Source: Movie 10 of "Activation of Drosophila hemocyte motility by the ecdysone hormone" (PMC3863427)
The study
The authors take hemocytes (fly blood cells) from larvae and white pre-pupae, culture them outside the animal, and test how the hormone 20-hydroxyecdysone and its receptor EcR bear on cell shape, movement and cytoskeleton.

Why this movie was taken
It is one of the receptor tests. Early third-instar larval hemocytes express a dominant-negative ecdysone receptor, UAS-EcRA(W650A), under the hemocyte driver HmL_GAL4. They were incubated with ecdysone for 3.5 h before filming. The view is a single bright-field panel with no fluorescent marker; the ex vivo cultures are on collagen IV. Stated rate is 1 frame per 15 s. The printed clock runs from 00:00 to 10:00, read as min:s, which fits that rate and about 43 distinct frames; the caption states at least 20 min of filming. Scale bar 10 µm.

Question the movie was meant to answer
How do the shape, membrane edge and position of these ecdysone-treated hemocytes behave over time when this receptor form is expressed?

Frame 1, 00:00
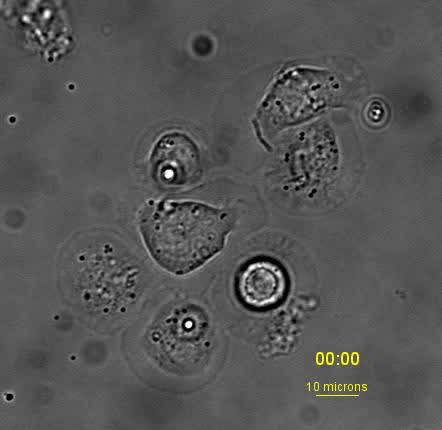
These are larval hemocytes, most of them probably plasmatocytes, the macrophage-like blood cells of the fly, settled on collagen IV. Such a cell normally grips the matrix through integrins and pushes out a thin actin-rich lamella, while myosin contraction pulls the edge back. To migrate, it must make one side lead and the other retract. In the animal, the 20-hydroxyecdysone pulse at the onset of metamorphosis helps turn fairly sedentary larval hemocytes into motile ones, and dominant-negative EcR prevents this (PMC3812043). The receptor, EcR with its partner USP, switches on target genes. The W650A form is thought to keep endogenous EcR from pairing with USP (PMC8411571), so it should block that response even after 3.5 h of hormone. The test is whether these cells can still polarize, ruffle and travel.

At the start, the cells are attached and well spread. Several have a thick, granule-filled body within a faint, nearly complete lamella some 20 µm across, an arrangement with no obvious front. Not all are symmetric: the central cell has a taut, angular body with its thin sheet extending mainly to one side, and the upper cell of the touching pair is elongated. One strongly refractile cell body stands tall and round within a broad skirt. The dark granules are probably lipid droplets or phagocytic vesicles. One frame cannot reveal whether any edge is moving.

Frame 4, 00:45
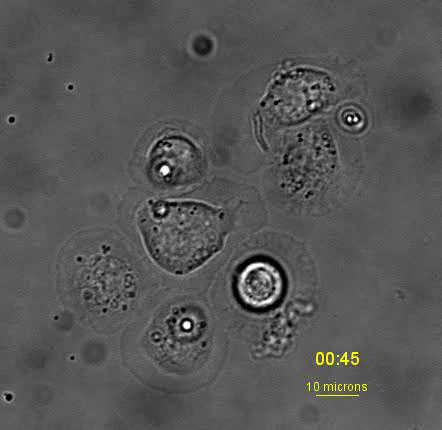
These hemocytes stay anchored while parts of their cortex and cytoplasm keep moving. Over 45 s the lamellae of the central and lower cells hold nearly the same outlines, and no cell body clearly travels. The hormone-treated cells are therefore not migrating measurably so far, though this is too short to credit the mutant receptor.

The upper cell of the touching pair changes most: its elongated body shortens and rounds while its broad lamella remains spread, and the fold at its flank resolves into paired ridges. Probably actomyosin pulls the thick cell body inward while adhesions hold the sheet, with the ridges being a buckled or ruffling membrane; a slight focus change could exaggerate them. Granules shift within several cells, as expected from vesicle transport or cytoplasmic flow.

A small refractile body, turning as it goes, moves about 5 µm toward the pair's junction, mostly within 30 s. Medium flow could carry it, since a loose clump also left the field, but it moves beside the upper cell's withdrawing tail and could be attached there. No engulfment is visible.

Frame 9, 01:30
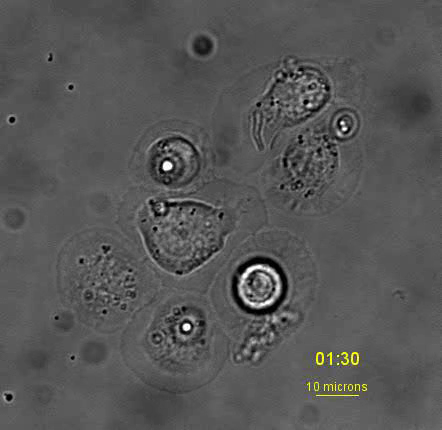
The upper hemocyte of the touching pair keeps contracting its body inside a lamella that does not withdraw. Its body narrows and draws out toward the paired ridges, a further curved fold appears beside them by 01:15, and small bleb-like bumps stand out along its far border. This strengthens the earlier reading: actomyosin probably gathers the thick cytoplasm while adhesions hold the sheet, which then buckles into folds. Its partner's granules also draw together, and faint radial folds appear at its lower margin.

The lobed, granular mass at the refractile cell's margin reshapes within about 15 s after 01:00, stretching along the edge by a few micrometres. It may be ruffling membrane, though a loosely attached clump or dying cell could deform similarly.

The small refractile body keeps turning and shifts another 2-3 µm toward the lower cell of the pair, perhaps tethered, without visible uptake. Across the group, edges are still anchored and no cell travels; active cortex is not producing migration.

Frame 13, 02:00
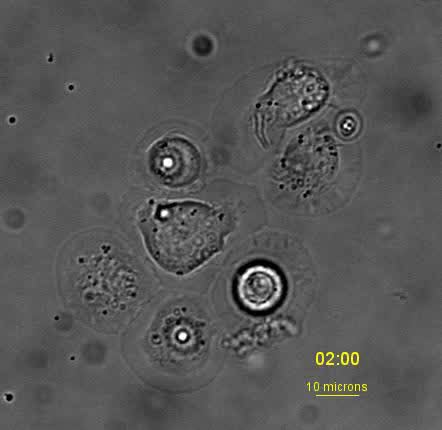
The hemocytes keep moving their contents and folding their thin sheets without giving up adhesion. In the lower cell, the bright inclusion travels about 2 µm away from the cell's upper end while neighbouring granules and the lamella barely shift, so this is probably motor-driven transport or local cytoplasmic flow rather than cell movement. The central cell's corner vesicle turns highly refractile by 01:45 and sits slightly further inward; it may be moving or rounding up, though a change in its height relative to focus could explain the brightness.

Short radial folds now also show in the refractile cell's skirt, like those in the pair's lower cell. They may be actin ribs or membrane buckled by inward tension.

The lobed mass swings about 5 µm at its free end, toward the lower cell, while its other end stays near the skirt margin. Such pivoting favours a tethered clump or cell remnant over a ruffle. No cell body travels, so a leading edge is still lacking.

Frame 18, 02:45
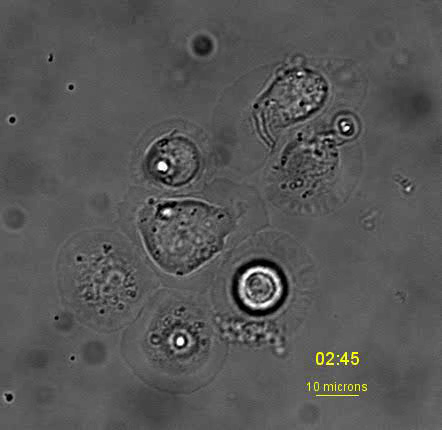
The hemocytes keep tightening their cell bodies and shifting their contents while their lamellae stay stuck to the matrix. The upper cell of the pair narrows further: its paired ridges lengthen and converge toward the junction, and the bumps along its far border stand out more. The blebs probably form where contractile pressure lifts weakly attached membrane off the cortex.

In the pair's lower cell, textured cytoplasm or membrane gathers beside the small refractile body by 02:45, and the radial folds at its lower margin sharpen. This may be a local ruffle responding to contact, but uptake is still not visible.

The small round cell's inclusion moves about 1.5 µm toward its edge, and the lower cell's inclusion continues about 1 µm away from that cell's upper end, both without their cells moving. The central cell's vesicle loses its brightness, so its earlier brightening was more likely a height or focus change than rounding up.

The lobed mass keeps turning in the same sense after 02:30: the end nearer the lower cell moves about 6 µm up along the refractile cell, while the other end drops away from it. Loose clumps drift nearby, so passive pivoting on a tether is likelier than ruffling. Still no cell migrates.

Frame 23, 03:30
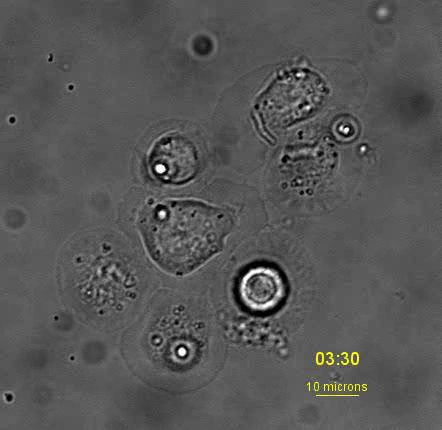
The hemocytes keep reorganizing their interiors while anchored, still without migrating. The lower cell shows this best: its inclusion moves about 2.5 µm farther from the cell's upper end in small successive steps, now carrying the surrounding thick cytoplasm with it, while the upper granules and lamella edge barely move. That favours local cytoplasmic flow or body repositioning, probably driven by actomyosin, over transport of a single vesicle.

In the pair's lower cell, the textured material beside the small refractile body gives way by 03:15 to a straight ridge near the junction, probably a membrane fold or ruffle. The small body remains outside it, which weakens the idea of an uptake response. The upper cell's body stops narrowing and becomes blunter, while its flank ridges and blebs persist.

The central cell's vesicle brightens again while moving about 1 µm toward its corner, consistent with changing height. Radial folds fade in two cells at once, so focus may contribute; that is not evidence of relaxed tension.

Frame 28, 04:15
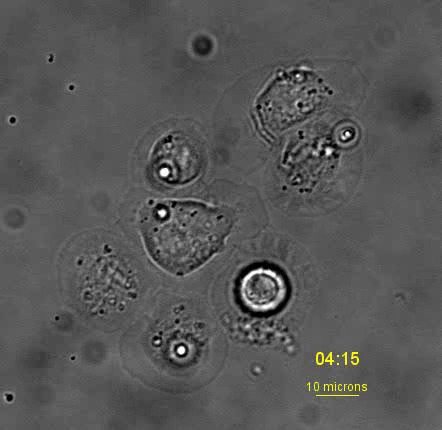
The touching pair remains the most active site, its cells refolding their cortex while adhesion holds their lamellae in place. In the pair's lower cell, the straight ridge near the junction is gone by 03:45. By 04:15 a sharp oblique fold marks the far flank, and refractile material gathers on the side facing the small refractile body. This turnover within tens of seconds fits transient ruffles or buckling driven by actin and myosin. The small body moves only about 1 µm and keeps its own outline, so contact persists without visible uptake. The upper cell's body becomes more angular, with its flank ridges lying close alongside it.

The small round cell's body and inclusion shift together by about 1 µm within an almost fixed lamella. In the lower cell, the inclusion stops, so that flow was a brief episode.

Radial folds reappear in two cells by 03:45, supporting a focus effect behind their earlier fading. Internal contractility continues, but still no cell establishes a leading edge or migrates.

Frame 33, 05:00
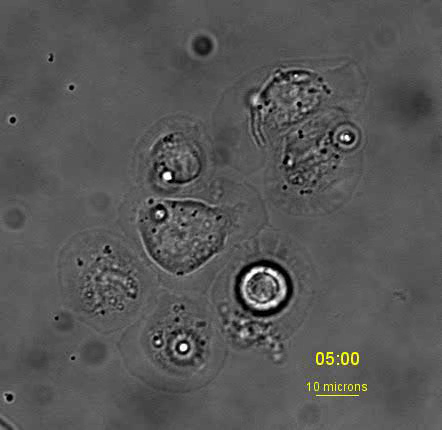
The touching pair keeps remodelling its cortex most strongly, and the upper cell's body and its folds are pulling apart. Its lower corner draws in by about 1-2 µm while the free ends of the ridges swing about 2 µm the other way, leaving them as separate parallel lines over the lamella. Actomyosin probably retracts the thick cytoplasm while the sheet stays adhered, so the slack membrane can pivot. A blurred bright spot over the upper end of the ridges at 05:00 is out of focus and was absent 15 s before, so it is more likely a particle drifting past above the cell than a bleb.

In the lower cell of the pair, the oblique fold gives way to a bright band across the body at 04:45, which then fades. Such rapid turnover again suggests transient dorsal ruffling or buckling. The small refractile body stays outside.

The central cell's blunt corner draws back slightly, with a small frilled fold on the adjoining lamella by 04:45, so local contraction reaches this cell too. The small round cell's inclusion shifts about 1 µm toward its body margin. The lobed mass shifts again, as a tethered clump would. No lamella advances as a front, and no cell migrates.

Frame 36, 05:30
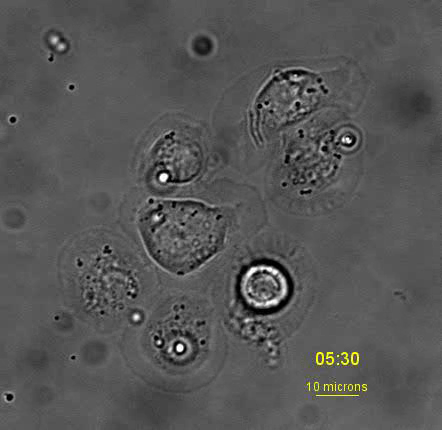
The upper hemocyte of the touching pair holds its new shape: its flank granules and the free ends of its paired ridges stay within about half a micrometre of where they were at 05:00, so the sheet beneath probably remains stuck and buckled. The bright spot over its flank is gone by 05:15, when a loose doublet is seen farther along the same path, which confirms that something floating had passed over. Its partner changes more, losing the bright spot and the band across its body by 05:15 while a smooth curve outlines its side of the junction. The central cell's frilled fold also vanishes, another transient deformation. In the left-hand cell a curved band crosses the body, so folding of the thick cytoplasm is not confined to the pair.

The small round cell's inclusion continues outward by nearly 1 µm to the body margin, while the body becomes more angular within its anchored lamella. Contraction or cytoplasmic flow could carry it; expulsion is not visible.

A small refractile particle appears between the two lowermost hemocytes by 05:15, then shifts about 3 µm. The doublet drifts the same general way but much farther, so flow is the likelier carrier, with no visible capture. Still no cell migrates.

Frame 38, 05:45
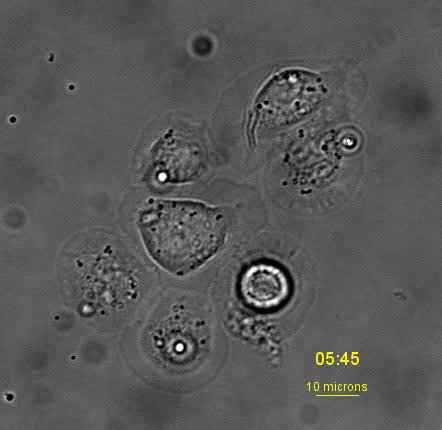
The touching pair keeps refolding its surface over anchored lamellae. Within 15 s the free ends of the upper cell's parallel ridges swing about 2.5 µm farther from its body. They remain paired, so they are probably a pliable membrane fold redirected by shifting actomyosin tension rather than fixed fibres. In the lower cell, a refractile oblique fold forms across the body within 15 s, much like the band at 04:45. Repeated folding at this site suggests recurrent dorsal ruffling or buckling.

In the central cell, the corner vesicle moves about 2 µm to the body margin, dims and looks elongated. Transport or local contraction could carry it there; release is not visible.

The refractile particle travels about 11 µm and now overlies the left-hand cell's lower margin, while the loose doublet leaves the field, consistent with flow. Whether it has attached is not yet clear. Radial folds fade in the refractile cell's skirt, possibly from a focus shift. No cell body migrates.

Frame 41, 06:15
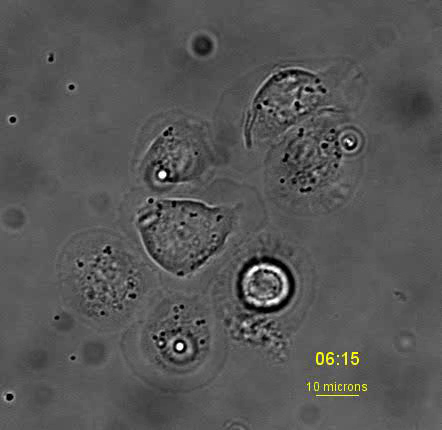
The hemocytes keep redistributing thick cytoplasm within anchored lamellae, and two bodies now spread slightly instead of contracting. The central cell's body bulges 1-2 µm into its drawn-out corner by 06:00 and stays there, while the lamella beyond it barely moves. The small round cell's body also fills out by about 1 µm around its inclusion. Local easing of cortical tension, or contraction elsewhere, could push cytoplasm into these regions; neither is a new leading edge.

In the pair, the lower cell's oblique fold is gone by 06:00, and a curved fold forms at the junction and persists. Fine folds also cross the upper cell's far lamella by 06:15, so buckling or ruffling has moved to new sites.

The particle over the left-hand cell lies outside it by 06:00 and then leaves, so it was not captured. The central cell's "corner vesicle" is now a bright bar between dark lines, so it may be a membrane fold. No cell migrates.

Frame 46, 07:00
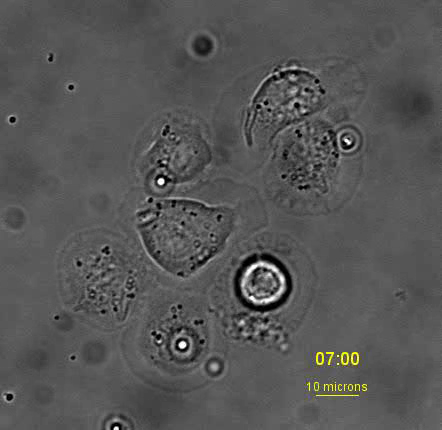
The hemocytes extend their contractile remodelling to the margin of the left-hand cell, where earlier the folding lay across its body, again without moving off. Ridges appear near its lower margin by 06:45, and by 07:00 several converge toward that edge while its lamella outline holds. They are probably ruffles, or membrane buckled as actomyosin pulls against fixed adhesions.

The small round cell separates its bulk from its inclusion. The inclusion moves about 1.5 µm outward, mostly between 06:30 and 06:45, and by 07:00 sits at the very edge of the body, which shifts toward the opposite side. It looks like a rounded knob, but the pale ring around it has the same radius, about 2 µm, as the ring around the lower cell's refractile inclusion, so much of that outline is probably its own halo. Uneven cortical contraction or cytoplasmic flow could have pushed it there; release is not visible.

In the pair's lower cell, folds cross the body and lower lamella at 06:45; by 07:00 the curved junction fold is gone and the body has drawn in to an angular lower corner. The upper cell's blebs become prominent again as its far-lamella folds fade. This strengthens the picture of recurrent, unpolarized contractility: no lamella leads and no cell migrates.

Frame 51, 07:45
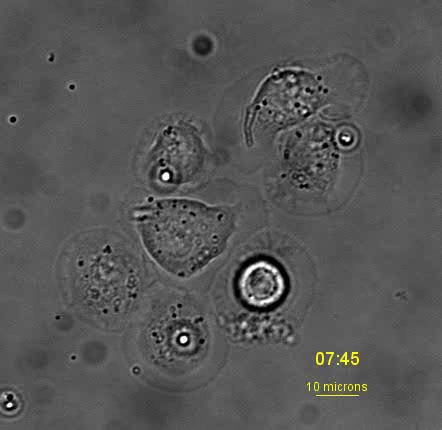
The small round cell takes its inclusion back from the body's edge instead of expelling it. Its body becomes smoother and rounder by 07:30, then the inclusion moves back about 1.5 µm, mostly by 07:45. The pale ring travels with it unchanged, as a halo would. This reversal suggests the inclusion rides on shifting cytoplasm or cortical tension and was not in a stage of release.

In the left-hand cell, the converging ridges fade by 07:45 without lamella withdrawal, so they were transient ruffles or buckles. The central cell's bright bar reorients and now projects about 1.5 µm beyond its corner, which favours a membrane fold over a vesicle.

The pair's lower cell draws in its flank by over 1 µm as curved folds return at the junction. Its partner's far lamella becomes sharper, but its edge moves less than about half a micrometre, so it is not advancing. A particle crosses the lowest cell's margin over about 30 s, probably carried by flow. Still no cell migrates.

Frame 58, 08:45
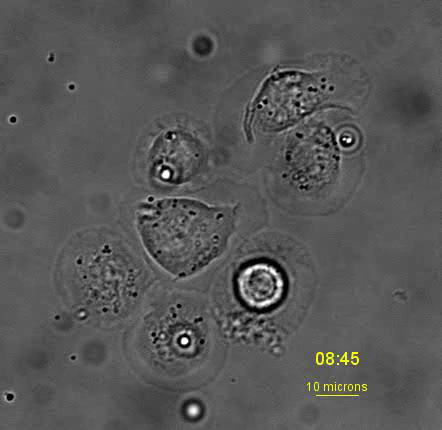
The hemocytes again pull their thick bodies taut while their lamellae stay anchored. In the central cell, the bar that projected from its corner draws back within the body outline after 08:15, and the opposite corner sharpens to a point. This supports a pliable membrane fold, probably reeled in by actomyosin tension between fixed adhesions. The small round cell also becomes more compact, with its inclusion retained.

In the touching pair, the short curved folds at the junction give way from 08:00 to one long arc that persists to 08:45. The lower cell loses its flank folds, while the upper cell narrows and its granules near the far lamella move outward by about 1 µm. Contraction may squeeze cytoplasm that way, but the lamella does not advance.

The particle leaves the lowest cell and reaches the left-hand cell's margin by 08:30, where it still shifts, so capture is unproven. The lobed mass swings about 4 µm, still tethered. No cell migrates.

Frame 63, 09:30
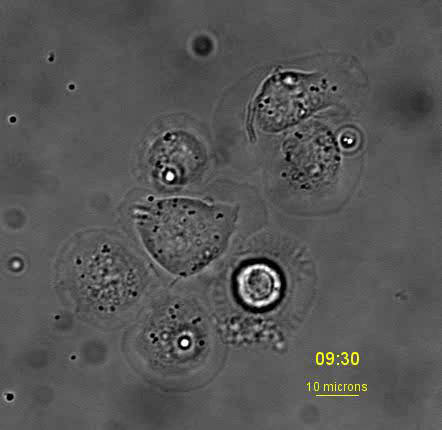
The hemocytes release some folds and form others over lamellae that remain anchored. The central cell's corner bar stays within the body until 09:00, then projects again by about 1 µm from 09:15, reversing its recent draw-in. This repeated movement supports a pliable fold shifting under changing actomyosin tension. At the cell's lower tip a thin strand lengthens to about 2 µm, perhaps a retraction fibre or pleat pulled taut between the body and an adhesion, while the opposite horn blunts slightly.

In the touching pair, the long arc at the junction weakens to a pale outline by 09:15 and the lower cell's body looks rounder, as if a buckle had relaxed. The upper cell's body end rounds off and stands slightly apart from its ridges, whose free ends separate again after lying almost merged.

The refractile cell's radial folds sharpen toward its skirt margin at 09:15, though focus may contribute. The particle on the left-hand cell shifts about 4 µm along the margin by 09:00, probably reaches the outer edge of the lamella by 09:15, and is gone by 09:30. It therefore seems to have rolled or drifted over the cell without being taken up. No lamella leads and no cell migrates.

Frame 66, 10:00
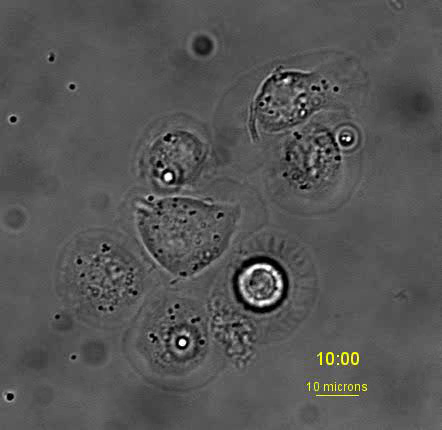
The hemocytes end the movie as they began, contracting locally but not migrating. The central cell draws its corner fold back by about 1 µm between 09:45 and 10:00, another reversible cycle, while the strand at its lower tip persists. In the touching pair, curved folds return at the junction at 09:45 and mostly fade by 10:00. The upper cell's ridges hold their position beside its flank, with their free ends slightly splayed, so this fold outlasts the folds that come and go around it.

The lobed mass swings its free end about 10 µm toward the lower cell, mostly after 09:45, exposing an intact skirt margin beneath. That further favours a tethered clump or remnant over a ruffle of the refractile cell.

Over ten minutes, active cortex never became a persistent leading edge. This fits a blocked ecdysone response under EcRA(W650A), but without matched hormone-treated controls in the same field, culture conditions or strong adhesion could also explain it.

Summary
These larval hemocytes behave as anchored, contractile cells without a front. Adhesions to collagen IV, probably integrin-based, hold broad thin lamellae in place, while actomyosin probably pulls and folds the thicker cell bodies and membrane above them. From 00:00 to 02:45 the upper cell of the touching pair gathered its elongated body into a narrow oval, and the line at its flank became paired ridges. Its lamella did not withdraw, and the ridges pivoted and regrouped until 10:00. The pair's lower cell made and lost folds within tens of seconds; the left-hand cell folded across its body from about 03:15 to 05:30 and near its margin around 07:00. The central cell kept its angular body while its corner fold projected and retracted by about 1 µm repeatedly from 07:45. The small round cell's inclusion moved to the body's edge by 07:00, then back by 07:45. The lower cell's inclusion moved several micrometres inside a nearly fixed outline, and the refractile cell's body rocked by about 1 µm inside its skirt. Deformation was mostly local and reversible, and never became directed movement.

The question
The movie answers the descriptive question clearly for ten minutes. Cell bodies changed shape and their folds turned over, but lamella edges moved about 1 µm at most and no cell migrated. Comparing 00:00, 05:30 and 10:00 shows the fixed positions; 02:45 and 07:00 show the shape changes.

It answers the receptor question only partly. Immobility fits EcRA(W650A) blocking the ecdysone response: in other work, hemocytes with dominant-negative EcR failed to disperse at metamorphosis (PMC3812043). In this set's ecdysone-treated UAS-only control, made for the EcR-B2 form, two cells extend and withdraw strands several micrometres long, mostly at their ends, and one shifts by several micrometres in 20 min; nothing like that appears here. The continuing contractility argues against general paralysis. However, that control is a different line with two cells, this movie's genotype is inferred, and the caption's 20 min exceeds the printed clock. Strong adhesion, crowding by neighbours or culture stress could also restrain these cells.

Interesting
1. The pair's upper cell keeps ridges at one flank from 00:15 to the end, sometimes merged at their free ends, although they pivot by 2-2.5 µm around 05:00 and again at 05:45 as the body changes. They may be slack membrane stored where cortex and adhesion meet. The persistence is clear; the mechanism is a guess. Membrane, F-actin and myosin markers, with Rho-kinase inhibition, would test it.

2. The small round cell's inclusion reaches the body's edge by 07:00 and returns by 07:45. It looks like a knob there, but its ring matches the halo around the lower cell's inclusion, so a membrane pocket is unproven. Carriage by shifting cytoplasm seems likelier than failed expulsion, with moderate confidence. Membrane and lysosomal markers imaged in three dimensions would settle it.

3. The small refractile body stays beside the pair's lower cell from about 01:30 to 10:00 without visible uptake, while a free particle passes over the left-hand cell's margin between 08:30 and 09:30 and leaves. Blocked EcR signalling could contribute: in other work, dominant-negative EcR hemocytes were poorer at both attaching and engulfing bacteria (PMC3812043). Continued contact is well supported, but firm binding, the body's identity and the cause are not. Feeding pH-sensitive labelled bacteria to mutant and control hemocytes, with and without ecdysone, would test this.

